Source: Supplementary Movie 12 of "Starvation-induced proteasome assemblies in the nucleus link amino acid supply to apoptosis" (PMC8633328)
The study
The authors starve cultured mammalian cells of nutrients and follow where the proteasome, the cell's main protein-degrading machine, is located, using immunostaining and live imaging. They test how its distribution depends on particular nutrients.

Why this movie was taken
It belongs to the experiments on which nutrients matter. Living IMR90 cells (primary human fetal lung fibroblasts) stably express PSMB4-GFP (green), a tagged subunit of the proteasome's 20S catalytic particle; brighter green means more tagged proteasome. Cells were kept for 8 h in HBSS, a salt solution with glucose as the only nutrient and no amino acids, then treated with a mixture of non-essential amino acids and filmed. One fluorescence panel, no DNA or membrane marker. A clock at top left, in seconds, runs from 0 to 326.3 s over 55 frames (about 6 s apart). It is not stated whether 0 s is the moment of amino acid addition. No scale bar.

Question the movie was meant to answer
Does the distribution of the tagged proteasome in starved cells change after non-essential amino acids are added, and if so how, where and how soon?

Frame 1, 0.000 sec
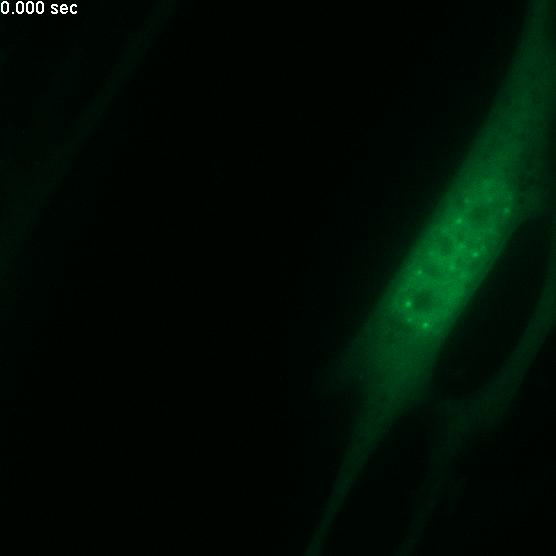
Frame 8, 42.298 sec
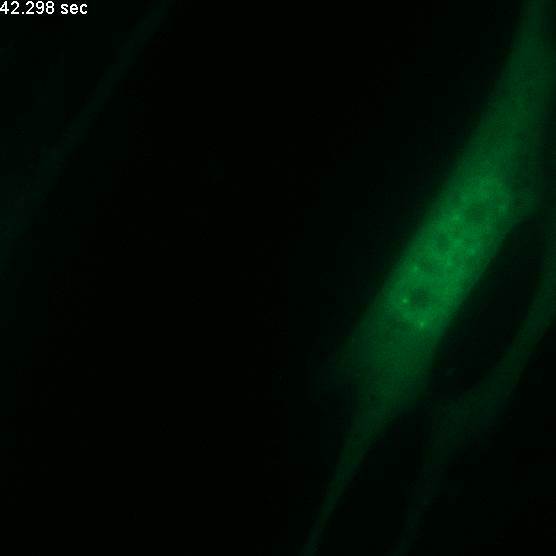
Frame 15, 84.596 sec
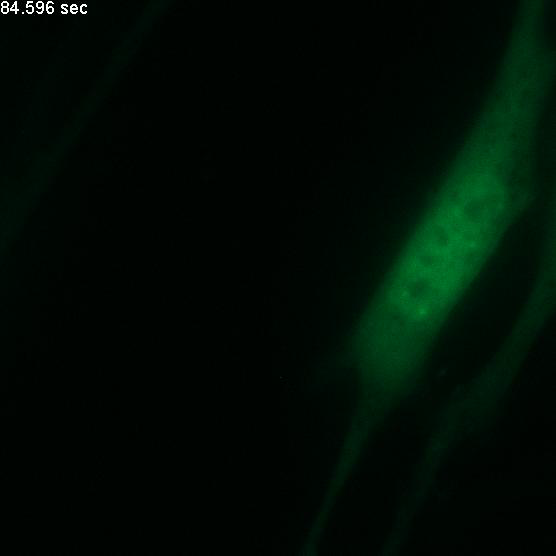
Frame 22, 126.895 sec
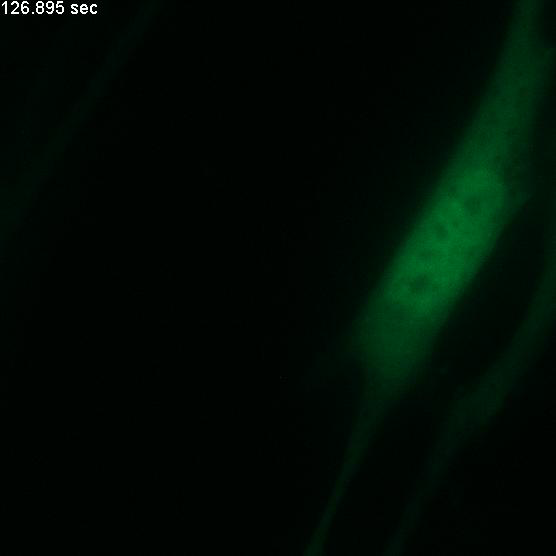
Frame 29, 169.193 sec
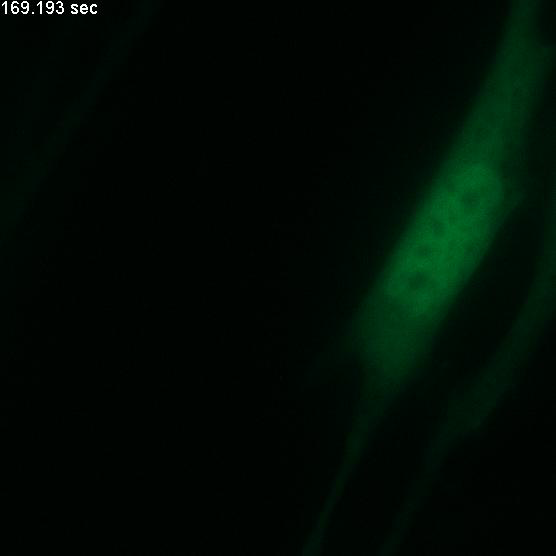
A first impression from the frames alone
Abrupt retraction and nuclear shift coincide with the second phase of focus loss. Seen: the foci hold nearly steady to about 60 s. From about 66 s the lower cell body draws in and narrows, the nucleus moves toward the upper arm and a neighbour's process straightens. The remaining foci fail over the same interval and are essentially gone by 109 s. Inference: contraction, adhesion loss or a medium or osmotic jolt may mark the true arrival of the added solution at about 60-66 s. Dissolution after arrival would then take under a minute. The alternative is that mechanical or volume change itself weakens the condensates. A change shared by two cells favours an external stimulus over a private event in one cell.

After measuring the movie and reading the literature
Cell retracts while its proteasome spots fade
In the one cell filmed, the final fading of the nuclear proteasome spots began at about 54 s, around when the cell body started to narrow and one or two frames before its lower end snapped back, but this movie cannot show whether the nutrient, a fluid disturbance or the tug itself was responsible.

The tests that would settle cause (mock addition, arrival dye, volume marker, more cells) cannot be run here; everything causal below rests on one cell in one movie.

Starved fibroblasts gather proteasomes into nuclear foci that dissolve when amino acids return. The first reader saw the cell jerk as the last foci went, and suggested that this marked arrival of the added solution.

The jerk is real. The lower nucleolus moves up at 0.54 px per frame until 66 s, then at 2.66, and the body below narrows from 59 to 29 px in four frames (kymograph). The upper nucleolus does not jump: the nucleus is pushed from below, shortens by about 7% and recovers. Focus signal, corrected for bleaching, falls to 0.57 by 30 s, holds near 0.59 until 54 s, then falls to 0.10 by 109 s. Of 15 foci, 13 exceed the null at 54 s and 3 at 109 s.

Blur is not the whole answer. The lower pole softens, but the upper nucleolus stays sharp while its foci go equally. Blur may explain part of the early fall.

Does the jerk mark arrival? Possibly. The second fall begins at 54 s (bootstrap 51-60 s), inseparable from the first narrowing at 48 s, and the left-hand cell's drift doubles for about 30 s around then. Against this, focus signal had already fallen 40%; this nucleus starts with 14 detectable foci against 31-99 in six starved nuclei of other movies; and fixed cells refed full medium take 20-40 min (Fig. 5k). The neighbour is no independent witness, since its process touches or overlaps the retracting corner at the start.

Does the jerk dissolve the foci? Probably not, but untested. The focus knee precedes the fast pull, unpushed foci go equally, and length recovers without foci. Foci vanish without retraction in 3 of 3 hexanediol nuclei. Against me, under hypotonic buffer nuclear length and foci fall and recover together, and one detergent-treated cell retracts as its foci vanish. Since hypotonic buffer clears foci in about 90 s (Fig. 6d), an osmotic contribution stays open.

The paper gives this movie one sentence, on rapid resolution. Abrupt fibroblast retraction is ordinary; proteasome foci that disperse as cell shape recovers are known under osmotic stress. What remains is a caution: Movie 12 has no arrival marker or mock control, and its late time course coincides with a mechanical event.

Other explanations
1. True arrival of the NEAA mixture at about 48-60 s with dissolution in under a minute (first reader): about 25%. For: plateau and knee at 54 s, neighbour turning at 63 s, left-hand cell's temporary speed-up. Against: earlier 40% decline; fixed cells refed full medium still have foci in about 84% at 20 min and about 10% at 40 min (Fig. 5k; different stimulus and assay); no arrival marker. The neighbour is not an independent witness: its process lies against the main cell's lower corner in frame 1 and separates as it straightens.
2. Osmotic or fluid jolt dissolves the foci, NEAA incidental: about 12%. For: hypotonic Tris clears foci in about 90 s (Movie 6; Fig. 6d). Against: the cell narrows rather than visibly swelling; nuclear/lower-cytoplasm ratio changes little (1.70 to 1.60, back to 1.7); hyperosmotic shrinkage forms foci (PMC8467775). Volume was not measured.
3. Mechanical compression dissolves or speeds loss of the foci: about 8%. For: timing; confinement reduces HP1-alpha condensates in IMR90 (PMC11862009). Against: focus knee before the fast pull; equal loss at the unpushed upper part; length recovers without foci.
4. Defocus as the whole cause: about 5%. For: lower edge softens, and a 3-px blur would copy most of the lower loss. Against: the upper nucleolus stays sharp while its foci go.

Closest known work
PMC8633328 (source, opened): same foci, NEAA dissolution and sensitivity to hypotonic and detergent change; retraction and its timing not mentioned in passages read.
PMC8467775 (nearest outside paper, opened): hyperosmotic nuclear proteasome foci mostly disappear in under 30 min on return to isotonic medium as cell shape recovers; same coupling of shape and proteasome foci, opposite direction, osmotic stimulus.
PMC11862009 (opened): confinement of IMR90 nuclei reduces HP1-alpha condensates within about 15 min, reversibly; different condensate and much larger deformation.
PMC10881163 (opened): fibroblasts make irregular, abrupt retractions of a narrow trailing edge; same kind of retraction, no proteasome.
PMC13465156 (opened): review; SIPAN dissolve on refeeding, no cell mechanics in passages read.
PMC11920827 and PMC9424315 (abstracts only): yeast proteasome condensates dissipate within minutes of glucose recovery; cytoplasmic forces reorganise oocyte nuclear condensates.
LEFT AS NEW: only the timing coincidence of retraction and late focus loss in one cell.

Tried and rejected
Phase-correlation tracking failed on a library argument; first null sampling failed; both redone. The first nucleolus starts in a check jumped to other holes and were replaced. A debris speck was tried as stage reference but moves before the retraction, so true stage drift is unknown. Otsu segmentation of the Movie 1 nucleus merged with other structures; its lengths were not used, so Movies 1 and 11 are judged by eye plus spot contrast in Movie 1. Fixed-threshold widths are affected by bleaching and drift, and the y=410 neighbour left edge hit the crop limit, so timing rests mainly on nucleolus tracking. The nucleolus-spacing knee (51 s) is noisy, with frame-to-frame scatter of a few px, and was not used to order events although it is earlier than the focus knee. My first draft counted seven comparison nuclei; it is six.

